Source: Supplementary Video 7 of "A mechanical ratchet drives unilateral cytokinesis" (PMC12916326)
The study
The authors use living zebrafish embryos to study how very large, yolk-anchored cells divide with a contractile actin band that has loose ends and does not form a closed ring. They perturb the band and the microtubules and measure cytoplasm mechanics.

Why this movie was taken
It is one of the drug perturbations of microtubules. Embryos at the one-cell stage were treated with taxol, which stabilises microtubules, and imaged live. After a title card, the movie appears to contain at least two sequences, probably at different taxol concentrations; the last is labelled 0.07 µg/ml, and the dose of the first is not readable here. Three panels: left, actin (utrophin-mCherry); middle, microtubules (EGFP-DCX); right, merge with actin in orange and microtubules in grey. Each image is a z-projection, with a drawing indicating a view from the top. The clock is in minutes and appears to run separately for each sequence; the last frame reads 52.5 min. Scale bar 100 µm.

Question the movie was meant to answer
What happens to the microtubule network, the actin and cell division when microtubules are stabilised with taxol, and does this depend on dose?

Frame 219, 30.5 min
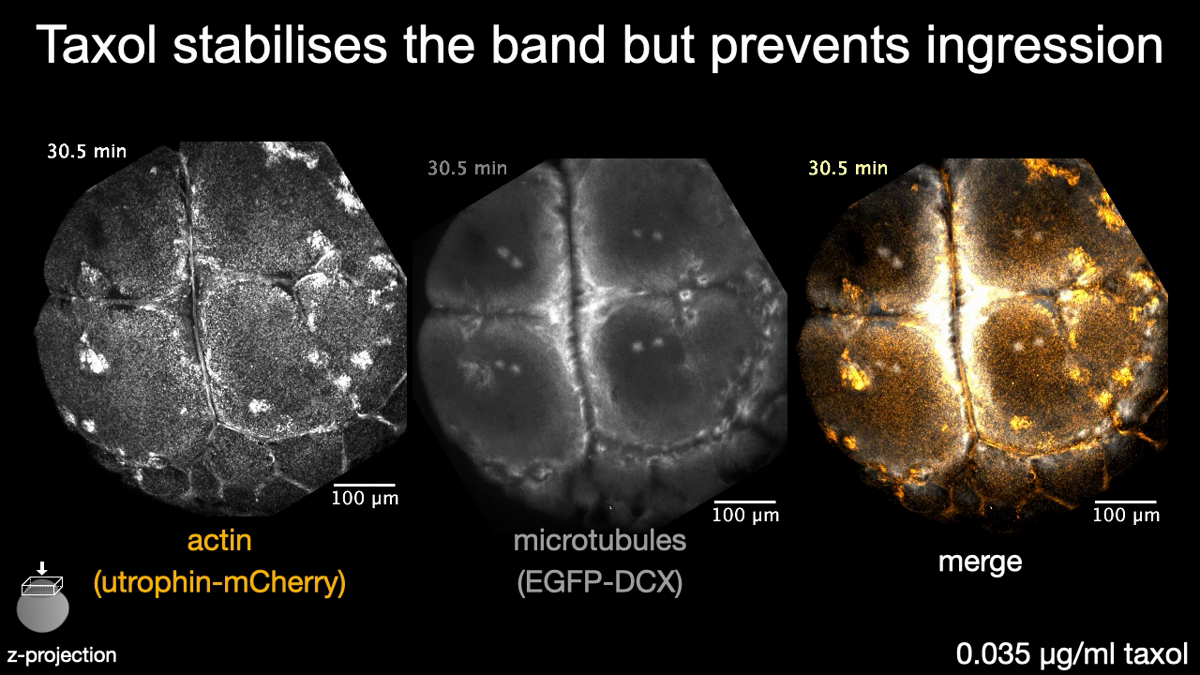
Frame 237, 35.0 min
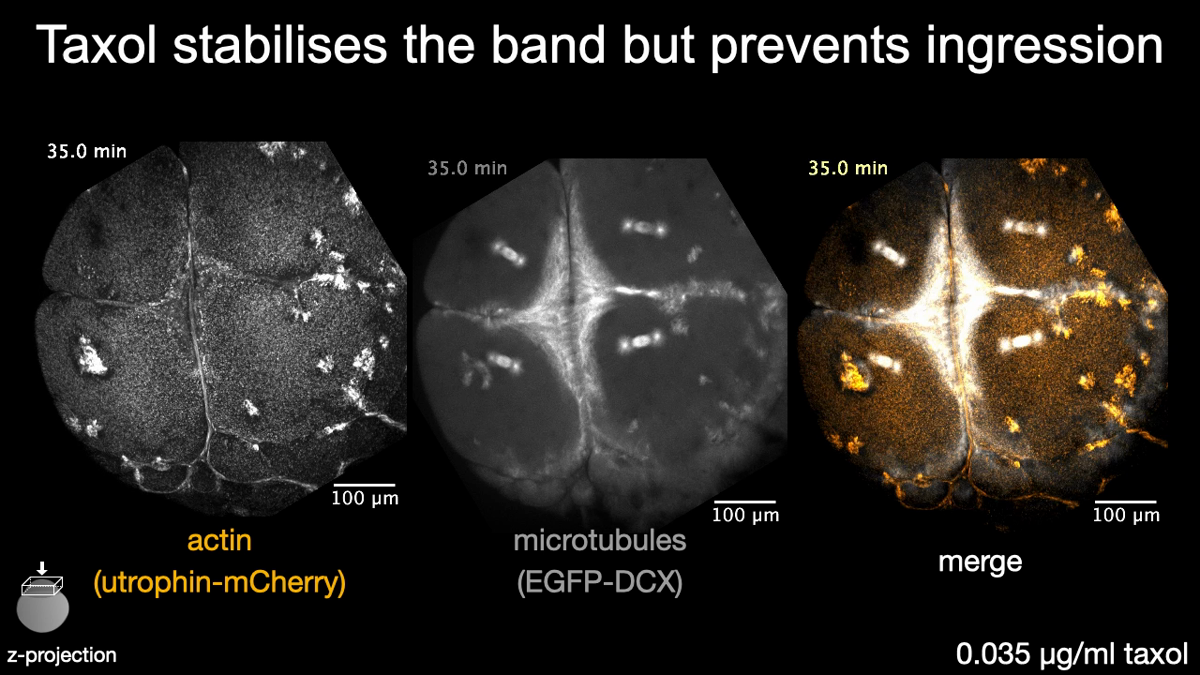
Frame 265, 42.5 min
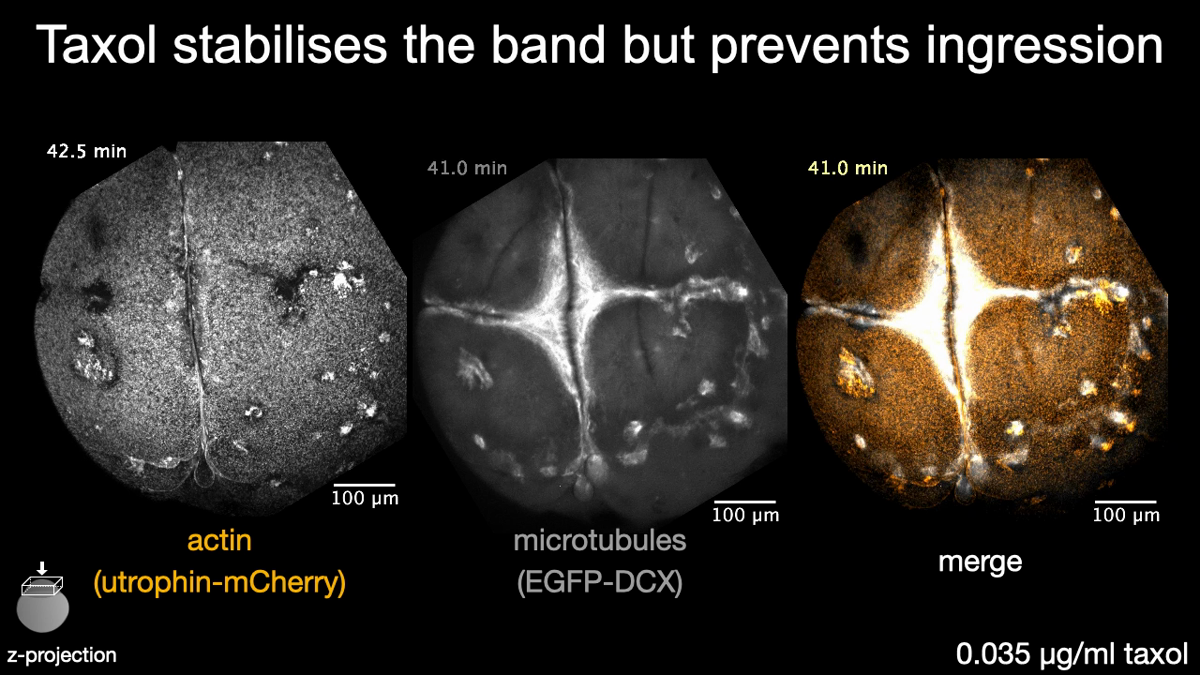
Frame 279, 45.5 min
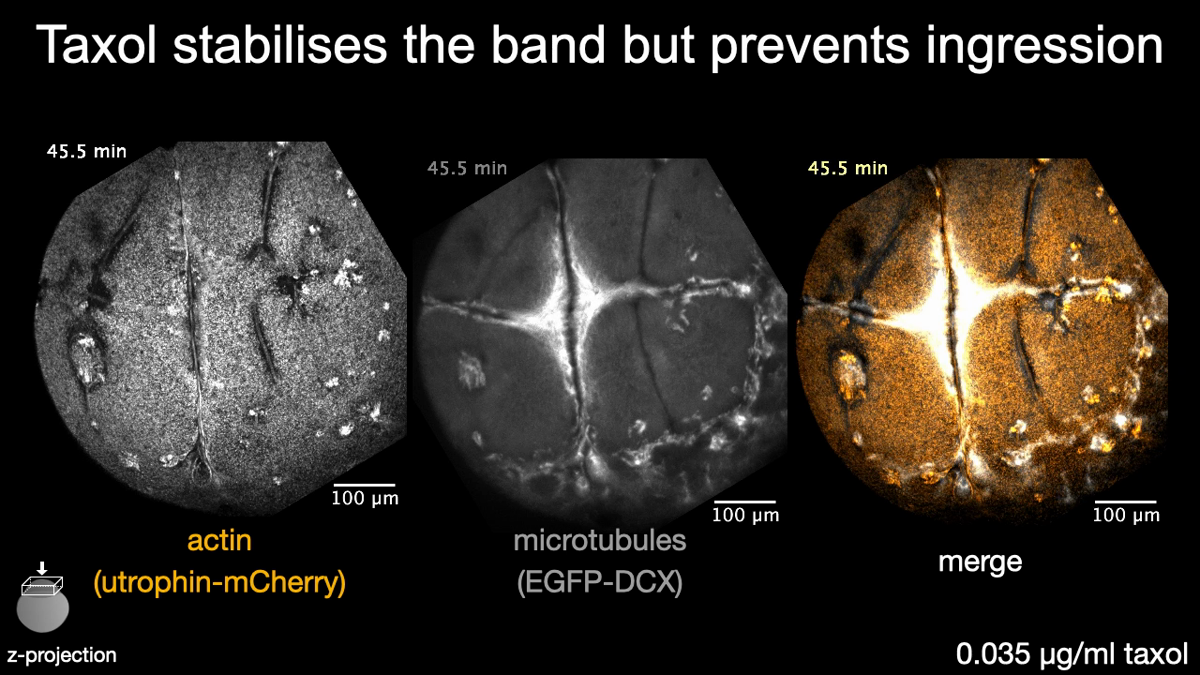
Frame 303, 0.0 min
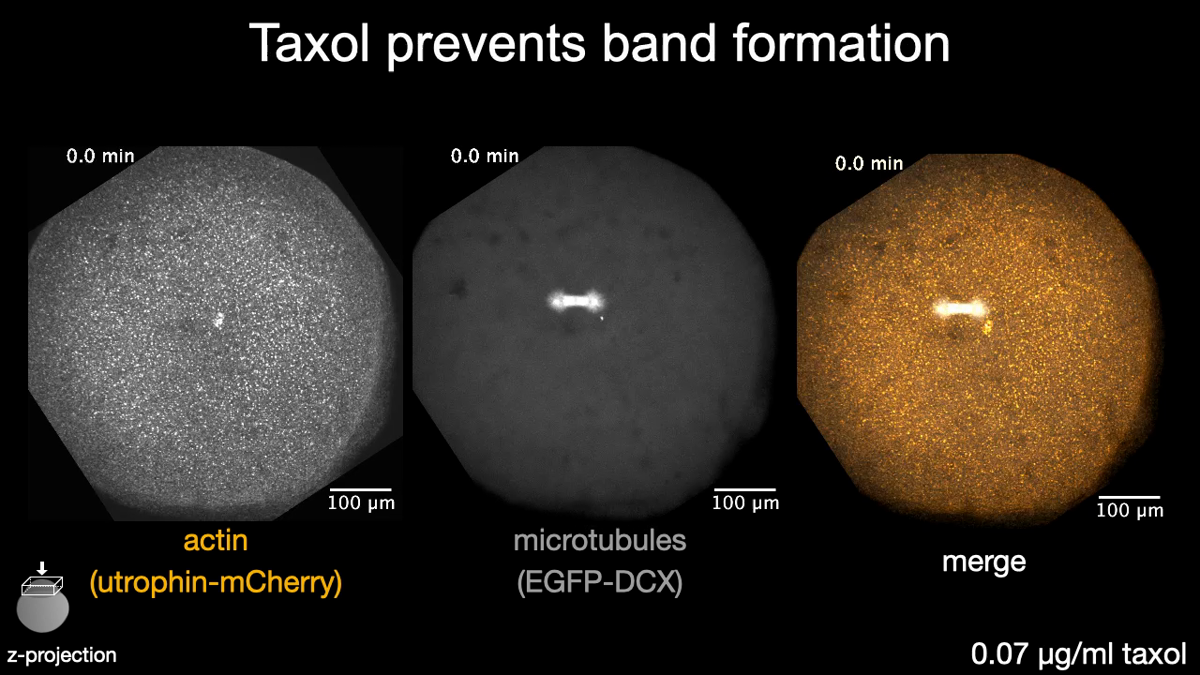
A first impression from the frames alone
Third division planes follow the former spindle in three blastomeres but appear displaced onto an ectopic microtubule cluster in the fourth. Seen: by 45.5 min the actin-cleared lines in the two better-imaged blastomeres and in the one with the tilted spindle pass close to where the spindle centre lay at 35 min, and the tilted spindle gives a tilted line. In the fourth blastomere the only clear line runs through the moat of the dome cluster, roughly 50 µm by eye from the old spindle centre. Inference: a large taxol-induced cluster may act like an extra aster and capture or redirect the division plane. The three other blastomeres serve as internal controls. Because the line is faint, it could instead be only the cluster's own moat extending.

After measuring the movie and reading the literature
Drug-made microtubule clump interrupts one cell's division line
In one zebrafish embryo given a microtubule-stabilising drug, three of four cells begin their third division midway along the spindle, while in one of four the line is missing along the upper side of the spindle and instead skirts a nearby microtubule clump, returning close to its expected path below it.

The tests that would show cause (removing the cluster, z-slices, a DNA marker, later frames) cannot be run here. This concerns four cells of one embryo, and one abnormal cell.

At the low taxol dose the embryo reaches its third division with microtubule clusters left from the previous cycle. The first reader saw three cells place the new line at the old spindle equator and a fourth, holding the largest isolated cluster, place it about 50 µm away on the cluster.

The comparison half is solid: in 3 of 3 cells the microtubule line starts within 1 µm of the equator at 38 min, and the actin line lies 0-12 µm away at 45.5 min; a tilted spindle gives a tilted line.

The fourth cell is abnormal, but not as described. On the upper side of its spindle the line is missing at 5 of 5 time points: a 1-4% dip against 17-44% in its neighbours, no deeper than random places in the same cell, while artificial 20% lines drawn there are recovered. The dark track follows the cluster margin, 29-48 µm outward, with both dots on its inner side. Below the cluster the shift mostly disappears. This spindle is tilted, so its expected line itself runs down and outward: the microtubule boundary is within about 15 µm and the actin tail 7-21 µm away, little more than the 6-12 µm shift of two neighbours.

The moat on the cluster's spindle side already exists before anaphase, so the most displaced segment is partly that older moat. I favour a spindle-set line locally interrupted and bent by cluster and moat, rather as the authors' microtubule-nucleating droplet interrupts a band. The alternative, that the cluster replaces the neighbouring aster, has support: the pole lies 8-9 µm from it and early growth is clear only on the other side. But a smaller cluster 10-17 µm from the spindle next door does not push its line away (1 of 2 such cells shifted), and clusters beside both second-division spindles leave the lines within 8 µm. Tilt on the embryo's curved flank also remains possible.

Supplementary Fig. 3a shows this embryo without comment on third-division planes. That meeting asters, even without nuclei, define division zones is established. What is left as new is one cell whose line skirts a drug-made cluster beside its spindle.

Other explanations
1) The cluster acts with or replaces the adjacent aster and shifts the boundary outward (about 20%). For: the spindle is 8-9 µm from the cluster; at 36.5-38 min growth is plain on the right, while on the left it overlaps the cluster; both dots end on one side. Against: growth over metaphase 1.11 left v 1.19 right at frame 249, a weak contrast contaminated by cluster and curvature; LR has a smaller cluster only 10-17 µm from its spindle (about 160 px against about 250-310 px in LL) and its line is not pushed away; the lower boundary is near the normal plane. Cluster size is a possible but untested reason for the difference.
2) Projection and tilt (about 10%): LL is on the curved edge and its spindle looks short (36 against 50-54 px on the right). Against: UL is on the same side, also short, and within 6 µm. No z-slices, so not excluded.
3) Drift or panel misregistration: rejected as main cause; the same shift gives -12 to 0 µm in 3 of 3 comparison cells and the MT panel alone shows the -30 µm minimum. Outward drift may explain much of the tail offset.

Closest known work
Nearest, PMC12916326 (source, opened; Fig. 2g a check, Video 5): a droplet that nucleates microtubules interrupts the band. Same: a local microtubule-nucleating body breaks the line. Left as new: in one cell the body lies beside a spindle end rather than at the midzone, and the line skirts it.
PMC12516129 (opened, passages): cites Nguyen 2014 that microtubule-depleted zones form midway between meeting asters; shows centrosome-free asters organising cytokinesis signals in frog extract. No taxol cluster competing with a spindle in an embryo.
PMC9016623 (opened, passages): multinucleate Dictyostelium furrows start at aster-free spaces; lone centrosomes also deplete myosin II. Other organism, no drug.
PMC13640693 (opened, passages): fluidised midplane between asters in frog extract; no taxol cluster or displaced plane found.
PMC7349700 (abstract only): unilateral furrows between aster areas.
PMC2194920 (abstract only): taxol crystals can mimic asters and bundles, a caution on what the clusters are.

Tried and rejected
Path tracing in LL at 38 min gave t=-0.8 µm, i.e. a normal plane; its window included the bright dots, so it is set aside for the masked test, but it is a result against the reading. The masked test on the lower side of LL gave 11-22% dips, overlapping the others (11-34%, from 38 min): either a normal line there or the cluster arm. Axis profiles find the actin line in 3 of 3 comparison cells at 45.5 min, but their MT minimum picks an edge artefact (about 56 µm) in UL and most LR frames, so LL MT values are supportive only. Aster-intensity ratios: too weak. 'Any nearby cluster redirects the plane': rejected (0 of 2 second-division cells; LR). My earlier LR cluster distance of 28 µm was by eye and is corrected to 10-17 µm. Not possible here: cluster ablation, z-slices, DNA marker, later frames.

